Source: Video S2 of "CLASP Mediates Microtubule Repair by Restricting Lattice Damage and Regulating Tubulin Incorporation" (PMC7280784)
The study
The authors grow microtubules from purified pig brain tubulin on glass, without cells, damage or cut them with a pulsed laser, and test how the microtubule-associated protein CLASP2α affects what follows. TOG2-S is a fragment of CLASP2α: its TOG2 domain plus the adjacent positively charged disordered region.

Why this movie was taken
It belongs to the experiments in which the laser is aimed at a point on the microtubule to cut it completely, giving two new ends. Three panels, one microtubule each: top, Rhodamine-tubulin alone (grey); middle, Rhodamine-tubulin (magenta) with 30 nM GFP-CLASP2α (green); bottom, Rhodamine-tubulin (magenta) with 30 nM GFP-TOG2-S (green). Free tubulin is present throughout (about 15 µM). Microtubules grow from stabilised seeds fixed to the glass. TIRF microscopy at 30°C, acquired in stream mode at 100 ms intervals; the printed clock runs from 0.0 to 89.9 s. Yellow marks show the laser site or break; the arrowheads are labelled "Ablation site". Scale bar 2 µm.

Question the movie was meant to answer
What happens to the microtubule ends made by laser cutting in each of the three conditions?

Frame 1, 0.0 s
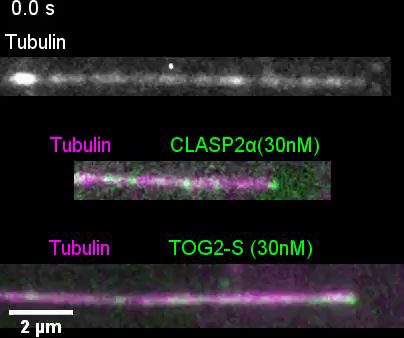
Each panel holds one microtubule, a hollow tube of αβ-tubulin dimers built from soluble tubulin onto a stabilised seed. Dimers join carrying GTP and hydrolyse it soon afterwards, so a growing end wears a thin GTP-tubulin cap over a GDP lattice that is strained and prone to fall apart. A cut through the shaft should therefore expose two uncapped ends. In earlier severing work the new plus end usually shrank at once, while the new minus end was more stable. CLASPs are known to suppress catastrophe and promote rescue, so the experiment asks whether CLASP2α, or its TOG2-S fragment alone, can hold a freshly cut end or restart its growth.

For now all three microtubules look continuous and no ablation mark is shown, so this is the intact starting state. Rhodamine-tubulin is unevenly spread along the tubulin-only microtubule, probably reflecting patchy incorporation of labelled dimers, so its dim stretches need not be gaps; the very bright end may be the seed or an aggregate. CLASP2α already sits in scattered patches on the lattice and at the free tip, and TOG2-S likewise, with a longer stretch near its tip. Both are thus present before damage. These tips are probably plus ends, but one frame cannot establish polarity or growth.

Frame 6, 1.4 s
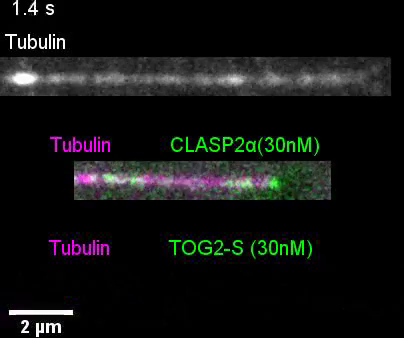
CLASP2α appears to be exchanging on an intact microtubule rather than sitting at fixed sites. Its patches along the shaft appear, vanish and shift within tenths of a second, while signal keeps returning at the free tip. Short-lived binding or diffusion along the lattice would explain this, although bending of the filament within the thin TIRF field and camera noise probably add flicker. The free end does swing sideways slightly, as expected from thermal motion. TOG2-S also redistributes, and its long stretch near the tip shortens by 0.3 s, so that stretch was not a stable coat. The rhodamine pattern on the tubulin-only microtubule largely holds its place, as label built into the lattice should.

No cut or shrinkage is visible up to 1.0 s, and 1.4 s is too short to resolve typical tip growth. The whole TOG2-S panel then goes dark, background included, which is lost image signal, possibly around the laser pulse, and not depolymerisation. That microtubule's state is unknown for now.

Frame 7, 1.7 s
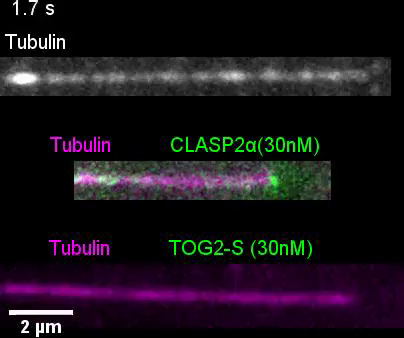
The microtubule in TOG2-S is still whole. Its rhodamine signal returns as one continuous shaft out to the free tip, which confirms that the blackout at 1.4 s was lost signal and not depolymerisation. Only the tubulin channel has come back. The GFP signal is missing from the lattice and surrounding solution alike, so this frame cannot show whether TOG2-S has left the microtubule. Slightly dimmer stretches of the shaft probably reflect uneven labelling, since no gap or retracting end is visible.

CLASP2α stays concentrated at the free tip of its microtubule, while the patch just behind the tip fades within 0.3 s. This fits a protein that binds the shaft only briefly but is found more persistently at the end, where it may recognise tubulin that is not yet fully locked into the lattice. Flicker could account for part of the difference. The tubulin-only microtubule also remains continuous, so no panel yet shows a cut.

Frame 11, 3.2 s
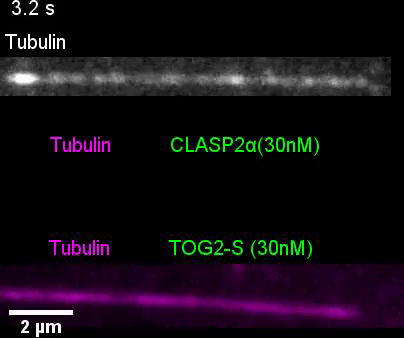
All three microtubules still show no cut. The one in TOG2-S stays a continuous shaft while its free end swings sideways by about 0.4 µm. A microtubule is stiff, but one held mainly at its seed still pivots and bends under thermal forces, or perhaps slight flow. The tubulin-only microtubule also wavers toward its tip with its labelling pattern intact. Neither tip changes length by more than the flicker, and growth over 1.5 s would be too small to resolve.

CLASP2α keeps a patch on the shaft nearer the seed side through 2.8 s, while another patch midway along appears at 2.4 s and has dispersed by 2.8 s. Lattice binding is therefore not uniformly brief: some sites stay occupied, or are refilled, for about a second. The tip also retains CLASP2α. At 3.2 s this whole panel goes dark, background included, so signal is lost, possibly around the laser pulse, and the microtubule's fate is unknown. GFP–TOG2-S remains unreadable.

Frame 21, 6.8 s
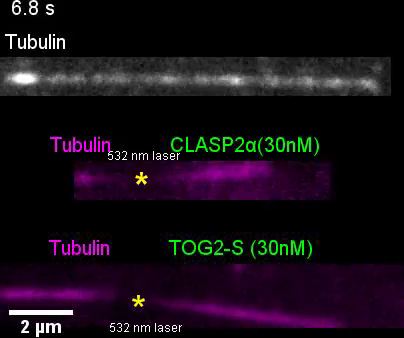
The laser has now hit the CLASP2α and TOG2-S microtubules, but neither is clearly severed yet. CLASP2α's microtubule returns whole by 3.5 s, and at 4.6 s both shafts lose rhodamine around the laser site, over roughly 1.4 µm (TOG2-S) to 2 µm (CLASP2α). That loss fades gradually at its edges, as bleaching would produce, because rhodamine absorbs 532 nm light strongly. A dark but intact lattice may therefore still bridge the gap.

The distal segments stay in line and do not drift away, which favours a remaining connection. By 6.8 s both tilt by several degrees away from their seed-side segments, with the bend centred on the laser site, so the damaged lattice has probably softened into a hinge. The rhodamine edges of the gap hold their places for over 2 s. Dark lattice could hide the first micrometre or so of shrinkage, so this argues against fast loss without excluding a short one.

The earlier blackouts preceded the laser marks, so a switch in imaging channel explains them better than the pulse. CLASP2α and TOG2-S are both unreadable, and the tubulin-only microtubule is unchanged.

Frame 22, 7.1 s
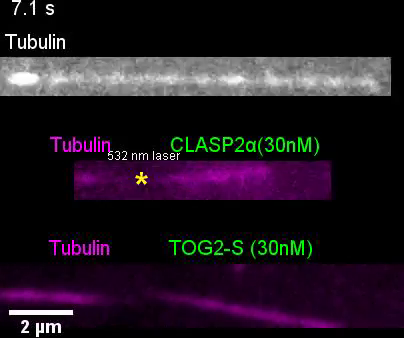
The microtubule in TOG2-S is now probably severed or held only by a very weak bridge. As its laser mark disappears, the tip of the seed-side segment dips and the near end of the distal segment rises, so the two no longer point at each other but are offset by roughly 0.2 µm. An undamaged microtubule is too stiff to make such a step over about 1 µm, so the segments seem to be pivoting almost independently. This weakens my earlier case for a connection, although faint rhodamine in the gap could still be a bleached, damaged bridge. The gap has not widened, but 0.3 s allows only about 0.1 µm of typical shrinkage, so the new ends' stability remains untested.

CLASP2α's microtubule keeps its dark gap without resolvable retreat. The tubulin-only microtubule stays continuous; its whole panel brightens, background included, perhaps from stray laser light, so this is not tubulin assembly. Neither GFP-tagged protein is readable.

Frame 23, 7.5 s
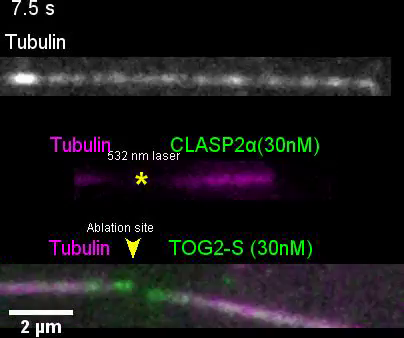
The microtubule in TOG2-S now appears fully cut, and TOG2-S sits on both new ends. The seed-side end has swung from slightly below the distal end to about 0.3 µm above it, so the segments are pivoting independently and a stiff bridge between them is unlikely.

As GFP becomes readable again, TOG2-S lines the stretches that had lost rhodamine, leaving a break of only about 0.5 µm. This supports bleaching as the cause of most of the wider dark gap, since TOG2-S probably needs lattice or end-bound tubulin to bind. Both ends carry it, so binding does not seem restricted to one polarity. It may recognise exposed or incompletely bonded tubulin, but the missing rhodamine makes GFP stand out there, and TOG2-S also coats the shaft. Its arrival went unseen, and protection from shrinkage is still untested.

CLASP2α's microtubule keeps its dark gap without clear retreat, CLASP2α itself being unreadable. The tubulin-only microtubule survives the brief brightening with its labelling pattern essentially intact.

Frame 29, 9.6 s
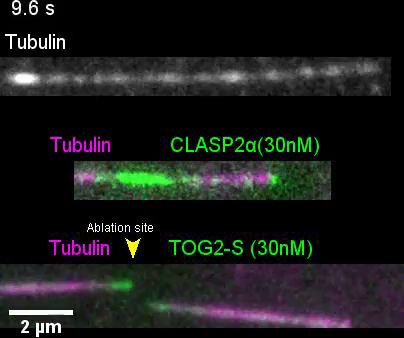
CLASP2α has gathered densely at the laser-damaged site of its microtubule. By 7.8 s, when its GFP is readable again, it covers about 1.7 µm where rhodamine had been lost, far more strongly than along the rest of the shaft, and it stays there through 9.6 s while smaller patches nearby come and go. CLASP2α probably finds many sites in damaged lattice or cut ends, although bleached rhodamine exaggerates the contrast. No break shows and the segments stay aligned, so the shaft may be only damaged, or CLASP2α may cover two close ends. The free tip also keeps CLASP2α and its position.

The severed microtubule in TOG2-S pivots further apart, but its seed-side end stays within about 0.1 µm over 2.1 s, when typical shrinkage would remove 0.5 µm or more. TOG2-S persists on that end, probably the new plus end, which fits protection. The distal end carries less, fluctuating TOG2-S and shows no sustained retreat. The tubulin-only microtubule, still uncut, merely swings, so a control comparison is lacking.

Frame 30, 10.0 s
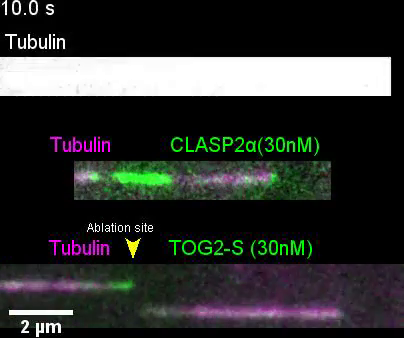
The distal piece of the microtubule in TOG2-S is now moving as a free rod, which settles that it was fully severed. Both its cut end and its far tip shift about 0.2–0.3 µm toward the seed side while it swings nearly parallel to the seed-side piece, offset by about 0.8 µm. Its length stays near 6 µm, so this is whole-fragment motion, probably thermal, and not growth at one end with loss at the other. TOG2-S fades at the distal cut end yet persists on the seed-side end, which holds its position. This supports preferential retention at the probable plus end, although part of the fading could come from the fragment tilting out of the TIRF field.

CLASP2α remains dense over its damage site without either side retreating, and stays at the free tip. The tubulin-only panel saturates completely, probably from the laser pulse, so whether that microtubule has been cut is unknown for now.

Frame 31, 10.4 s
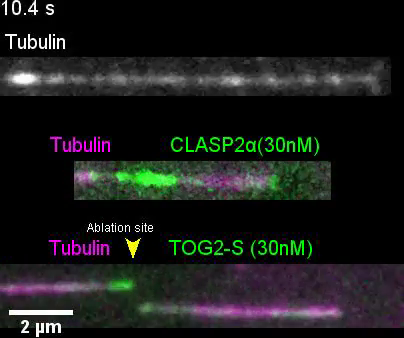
TOG2-S is back on the distal cut end of its severed microtubule, so the fading at 10.0 s was transient and weakens my case for selective retention at the other end. A compact spot now marks that end, with fainter TOG2-S along the rhodamine-poor stretch behind it. Rebinding would explain this, as would the freely swinging fragment tipping back into the TIRF field. TOG2-S remains denser on the seed-side end, over about 0.7 µm, and that end has held its place since 7.5 s. Both new ends have therefore escaped fast shrinkage so far.

The tubulin-only microtubule emerges from saturation still continuous, with its bright patches in place and no bleached gap, so the control has not visibly been cut. The forked blur at its far tip is more likely motion or image residue than splayed protofilaments.

CLASP2α still fills its damage site; a slight narrowing near the seed side is within flicker and does not establish a break.

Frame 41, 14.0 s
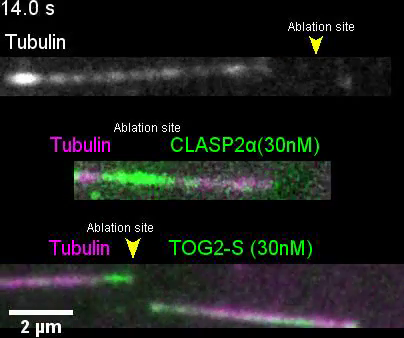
The tubulin-only microtubule is now cut, and its seed-side end, probably a plus end, depolymerises at once. The shaft is still continuous when the laser mark appears at 12.2 s, so the 10.0 s saturation was not the severing event. By 12.5 s it ends at the laser site, and over the next 1.5 s the end retreats about 1.3 µm (roughly 0.9 µm/s) while labelled patches disappear one after another. With no stabilising cap, the GDP lattice probably peels apart.

The distal piece, about 2 µm long, has already gone dark at 12.5 s. Losing it within 0.4 s by shrinkage would need about 5 µm/s, so bleaching or swinging out of the TIRF field is likelier. Only a faint spot reappears there at 14.0 s, so its fate is unclear.

This supplies the missing comparison: the seed-side end bearing TOG2-S has barely moved in 6.5 s, which supports protection. Its distal fragment drifts away and tilts without clear shortening, still carrying TOG2-S.

CLASP2α's dense patch extends about 0.4 µm seedward, suggesting spread along lattice, while neither side retreats; complete severing there remains unproven.

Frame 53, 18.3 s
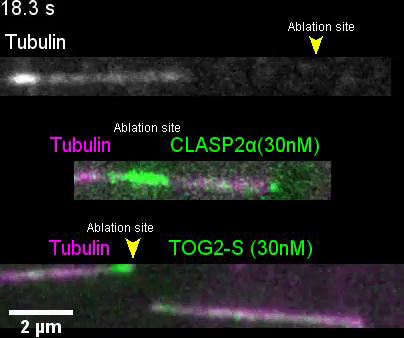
Without CLASP2α, the seed-side microtubule keeps depolymerising, with no pause or rescue resolved. Its end retreats another 2.5 µm in 4.3 s, about 0.6 µm/s, a fast rate consistent with uncapped GDP lattice peeling apart. About 15 µM free tubulin is evidently not enough to rebuild a lasting cap here. The faint distal spot is lost by 14.7 s, through depolymerisation or escape from the TIRF field.

The seed-side end bearing TOG2-S holds against this. It swings beyond the cropped view at 16.1–17.2 s, then returns at full length, so that disappearance was pivoting. Almost 11 s after the cut was recognised, neither new end has clearly shortened, although TOG2-S remains weaker on the distal one. Rhodamine at the very end of the seed-side piece was weakest just after the cut and now at least matches the lattice behind it, an early hint that some fresh tubulin is binding there without visible elongation.

CLASP2α stays dense at its damage site, but its seedward edge fluctuates, so the spread I suggested at 14.0 s was transient. Both flanking segments persist, slightly offset, without proving a complete cut.

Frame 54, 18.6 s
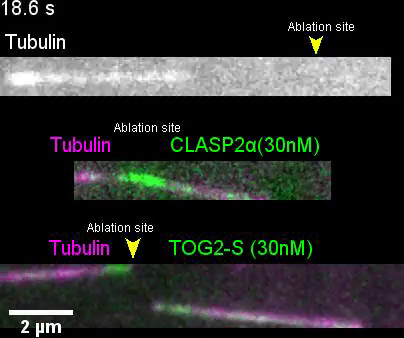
CLASP2α's microtubule is bending or pivoting at its damage site. The distal segment swings by roughly 5° in 0.3 s, carrying its free tip sideways by at least 0.3 µm and out of the cropped view, so the missing CLASP2α tip spot does not mean unbinding or shortening. Most of the dense CLASP2α patch tilts with the distal segment and lines up with it, while the seed-side segment keeps its place. The weak point therefore probably lies near the seedward edge of the patch, and much of the CLASP2α probably sits on bleached lattice still continuous with the distal piece. A soft hinge or a complete cut held close by CLASP2α would both fit, but neither side retreats.

The tubulin-only microtubule's end shows no resolvable change. Its panel brightens with the background, as at 7.1 s, so this is not regrowth or rescue. TOG2-S remains on both new ends of its microtubule, dimmer on the seed-side one as that grazes the crop edge, with no clear shortening.

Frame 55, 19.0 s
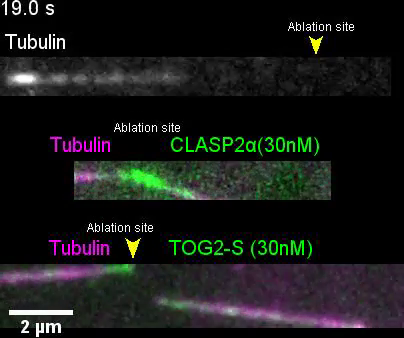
CLASP2α's microtubule is folding more sharply at its damage site, which shows that the lattice there has lost most of its stiffness. The distal segment tilts roughly another 10° in 0.4 s, to about 20° from horizontal, and more of it leaves the cropped view. The seed-side segment keeps its place. Thermal forces could not bend an intact microtubule that sharply over about half a micrometre, so it is either fully cut or joined by a very flexible remnant. The dense CLASP2α patch again turns with the distal piece, while faint signal still spans toward the seed-side segment. CLASP2α could be helping to hold the pieces together, but this is a guess. Neither side visibly retreats.

The tubulin-only end has receded by about 0.2 µm at most, compatible with continued depolymerisation but barely resolved after the brightening ends. The distal fragment in TOG2-S pivots, its cut end moving about 0.2 µm without shortening, and TOG2-S remains on both new ends.

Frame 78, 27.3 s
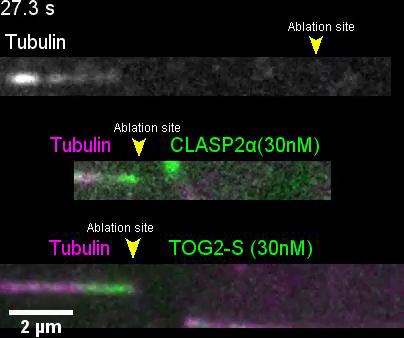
CLASP2α's microtubule is now clearly severed, and CLASP2α remains on both new ends. The dense patch folds further at 20.4 s, then parts by 21.9 s into a roughly 0.6 µm stretch on the seed-side end and a brighter patch, probably on the distal cut end. Faint signal still joins them for a moment at 23.7 s, but from 26.2 s the second patch swings freely and lies about 1 µm away at 27.3 s, so CLASP2α no longer bridges the pieces. The seed-side end holds its place for over 5 s, which supports protection. Distal length is unmeasurable.

Without CLASP2α, the tubulin-only end loses another 2 µm without rescue, but more slowly: about 0.25 µm/s overall, less toward the end. Variation in lattice stability may explain this.

Both ends in TOG2-S appear to be gaining new tubulin. The distal cut end, drifting about 0.8 µm away, develops a rhodamine-bright tip of roughly 0.3 µm by 25 s. Behind it lies the stretch rich in TOG2-S and poor in rhodamine that used to form the end, so addition of unbleached tubulin is likelier than shortening. The seed-side end stays within 0.1–0.2 µm of the cut, but a thin rim there is now brighter in rhodamine than the bleached lattice behind. Some tubulin is therefore probably joining or filling in a ragged end, well before any sustained growth.

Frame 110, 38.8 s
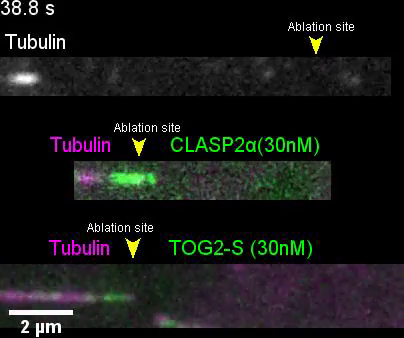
Without CLASP2α, the microtubule depolymerises all the way to its bright stabilised seed, losing its last 2.5 µm between 27.3 and 34.8 s (about 0.35 µm/s). Shrinkage stops there, so the bright stretch is the seed and not an aggregate. No regrowth from it shows by 38.8 s.

CLASP2α's seed-side end has not only held but is regrowing slowly. Rhodamine just beyond the cut climbs steadily from barely above background and its edge moves out by about 0.2 µm; new, unbleached tubulin explains this better than CLASP2α binding to dim old lattice. From about 37 s a separate CLASP2α spot marks the outer end, about 0.5 µm beyond the cut, while the dense coat behind it brightens and lengthens. The distal fragment pivots, then leaves view still carrying CLASP2α.

TOG2-S keeps its seed-side end in place, with its thin rhodamine rim but no net elongation, despite fluctuating binding. Its distal end returns about 0.8 µm seedward, so the earlier shift was drift. That end keeps its short rhodamine-bright tip ahead of the TOG2-S, without clear lengthening.

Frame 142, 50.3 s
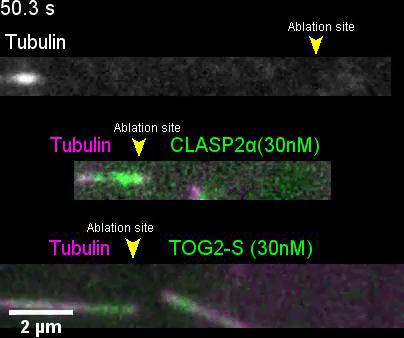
CLASP2α's seed-side end is keeping and extending its new lattice. Rhodamine beyond the cut brightens by about half and its edge gains a further 0.1–0.2 µm, to about 0.4 µm past the mark. CLASP2α's outer spot fades from about 43 to 48 s while that rhodamine stays, so loss of the spot means unbinding and not shrinkage. CLASP2α also remains dense on the old lattice beside the cut.

The distal ends, probably minus ends, also carry new tubulin. As the fragment in TOG2-S pivots back into view, its rhodamine-bright tip of roughly 0.3 µm still lies beyond the stretch rich in TOG2-S and poor in rhodamine. Lattice nearest the cut should be the most bleached, so this tip is probably fresh tubulin, and its length has hardly changed since about 27 s. A similar rhodamine tip leads the CLASP2α on the fragment that reappears by about 47 s, roughly 1.7 µm from the other cut. CLASP2α reached the end of that fragment when last seen, so it has probably regrown too, although motion between channel exposures could exaggerate the order.

The seed-side end in TOG2-S stays fixed while the shaft tilts; its rim brightens a little. The bare seed shows no resolved regrowth about 15 s after shrinkage stopped.

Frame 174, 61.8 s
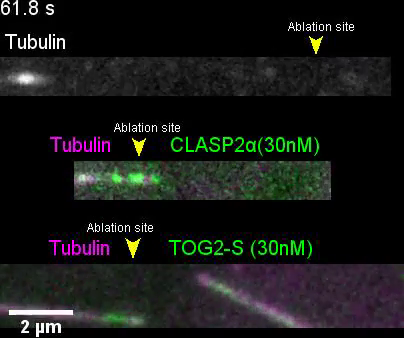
The end preserved by TOG2-S now begins sustained regrowth. Its rhodamine tip, little more than a rim until about 50 s, extends roughly 0.5 µm beyond the TOG2-S-rich bleached stretch by 61.8 s as the end advances by about 0.25 µm. Fresh, unbleached tubulin explains this order best. Most TOG2-S stays behind, so it probably preserves damaged lattice without persistently tracking the growing tip.

CLASP2α's end adds little in this interval. Its rhodamine edge gains no more than about 0.1 µm, and the outer CLASP2α spot, visible again by 51 s, comes and goes about 0.6 µm beyond the cut, near where it first appeared. It is therefore probably exchanging at the tip of lattice built earlier, while growth is slow or paused. The dense coat behind thins at times without any shrinkage.

In TOG2-S, the distal fragment keeps its rhodamine tip while drifting, supporting new tubulin at that end too. CLASP2α's fragment leaves view. Without CLASP2α, the seed gains a faint extension of about 0.3 µm, starting near 57 s, probably normal regrowth after complete loss of the shaft.

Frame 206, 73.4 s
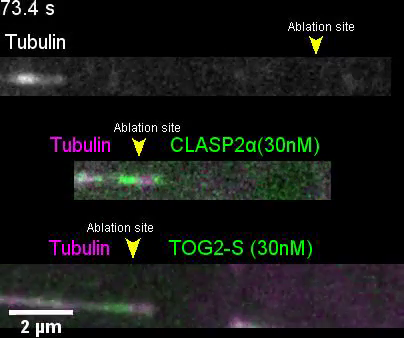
The end preserved by TOG2-S is now plainly elongating, so it has passed from stability to regrowth. Its rhodamine-positive tip lengthens from about 0.5 to 0.75–0.8 µm in 11.6 s, while the TOG2-S-rich bleached stretch behind it stays put. New tubulin is therefore adding beyond the preserved lattice, and TOG2-S does not track it densely.

Without CLASP2α, the seed's extension also lengthens by about 0.5 µm (roughly 0.04 µm/s), so regrowth there is now clear. It is no slower than at the TOG2-S end, which suggests that TOG2-S matters mainly by preventing loss after the cut, after which ordinary assembly can resume; one microtubule per condition cannot compare rates firmly.

Beside CLASP2α, rhodamine shows more clearly between the dense patch and the outer spot, supporting new lattice there. The spot comes and goes, probably through exchange, and the end advances by at most 0.1 µm, so growth is slow or paused.

The distal fragment in TOG2-S keeps its rhodamine tip as it drifts mostly out of view.

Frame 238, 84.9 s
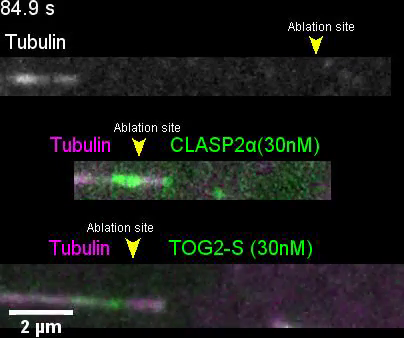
All three seed-side ends are now growing at about the same pace. Over 11.5 s each gains roughly 0.3–0.4 µm (about 0.03 µm/s): the bare seed's extension, the rhodamine tip beyond the TOG2-S stretch (now about 1.2 µm long), and the end marked by CLASP2α, whose slow or paused growth at 73.4 s has therefore resumed. Similar rates suggest ordinary assembly from the same tubulin pool. Both proteins seem to act mainly by preserving the cut end, so regrowth starts near the cut instead of back at the seed, though one microtubule each is thin evidence.

CLASP2α stays dense on the old damaged lattice while its coat spreads seedward and shrinks back, consistent with exchange, and its tip spot returns beyond the new lattice. TOG2-S also brightens the growing tip at 75.2 and 79.1 s, so it can visit new ends without persistently tracking them.

The distal TOG2-S fragment pivots back with its rhodamine tip intact, again supporting regrowth there. CLASP2α's isolated spot cannot be assigned to its fragment.

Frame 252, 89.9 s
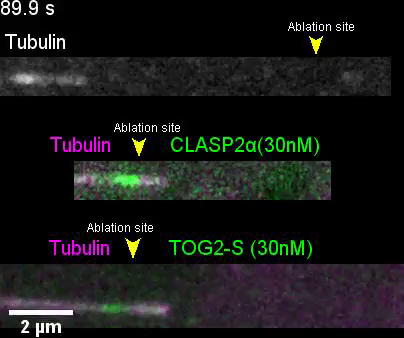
The preserved ends finish the movie extended past the cut, though still without the several micrometres carried off in the distal pieces, while the unprotected one is near the start of its recovery. The bare seed's extension gains another 0.2–0.3 µm in 5 s, yet its tip remains about 7 µm short of the cut. The end preserved by TOG2-S lies about 1.1 µm beyond its ablation mark, having advanced by about 0.1 µm, and the CLASP2α end about 0.9 µm beyond with no clear net gain. The similar growth rates I noted at 84.9 s therefore do not hold at every moment, as expected of variable assembly.

CLASP2α's dense patch thins at 85.6 s while its tip spot stays bright, then refills by 86.7 s. Loss of focus would probably dim both, so exchange on old damaged lattice is likelier. The tip spot comes and goes without shrinkage, so the end needs no continuously visible CLASP2α. TOG2-S stays behind the new lattice.

In these examples both proteins appear to block post-cut depolymerisation and permit regrowth from the cut. The distal ends, now out of view, remain less certain.

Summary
A growing microtubule is protected by a GTP-tubulin cap over an unstable GDP lattice, so cutting the shaft exposes ends without that cap. Without CLASP2α, the seed-side end (probably a plus end) was shrinking right after the cut at about 12.5 s. It lost nearly 9 µm at a variable rate (from about 0.9 µm/s at first to roughly 0.25 µm/s), reaching the stabilised seed by 34.8 s. Regrowth from the seed began near 57 s.

The laser hit the other two microtubules by 4.6 s. The one in TOG2-S was visibly severed by 7.5 s. The one in CLASP2α became a hinge and clearly parted only by 21.9 s. Both proteins covered the rhodamine-poor lattice beside the cut, and neither seed-side end shortened clearly. CLASP2α's end gained new tubulin slowly from about 26–39 s onward. The end in TOG2-S gained a thin rhodamine rim by about 19 s but elongated steadily only from about 50 s. They finished about 0.9 µm (CLASP2α) and 1.1 µm (TOG2-S) beyond their ablation marks. Both proteins probably hold the damaged end until ordinary assembly resumes.

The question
The movie answers this clearly for the seed-side ends shown, but only partly for the distal ones. With tubulin alone, the seed-side end depolymerised to the seed (12.5–34.8 s) and regrew only from there. With CLASP2α it persisted and regrew from near the cut (21.9–89.9 s). TOG2-S did the same (7.5–89.9 s), so this fragment is enough for protection in this example.

The control's distal piece went dark within 0.4 s of the cut, too fast for shrinkage, so its fate is unknown. The TOG2-S distal end survived and probably regrew by about 0.3 µm by 25 s; CLASP2α's probably carried new tubulin by about 47 s. These cannot be credited to the proteins: in another movie of this study, one new end stayed stable and slowly regrew with tubulin alone. Polarity is inferred, and there is one microtubule per condition.

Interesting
1. Both proteins stay dense on old lattice beside the cut after new lattice has grown past it. They may recognise damaged or incompletely bonded tubulin. Confidence is moderate, because bleached rhodamine exaggerates the contrast. Quantifying GFP alone after matched bleaching without damage, and after damage to unlabelled microtubules, would test this.

2. In TOG2-S, rhodamine returned to the outermost 0.2–0.3 µm of the seed-side end about 30 s before the end advanced steadily. Tubulin may first fill in a ragged end, so stopping loss, repairing the end and elongating could be separate steps. In earlier work neither CLASP2α nor TOG2-S slowed shrinkage once begun (PMC6035287), which fits blocking its onset. Confidence is moderate for the early rhodamine and low for repair as its cause. Kymographs with two tubulin colours, and a GTP-state reporter, could test the order.

3. The CLASP2α-coated site folded and held for over 15 s, whereas the TOG2-S site parted within about 3 s. CLASP2α might tether cut ends, but confidence is low: in another movie of this study, laser-damaged sites under both proteins stayed joined, so the damage here may simply have differed. Matched laser doses with separation times measured, or optical-trap pulling with and without CLASP2α, would test this.

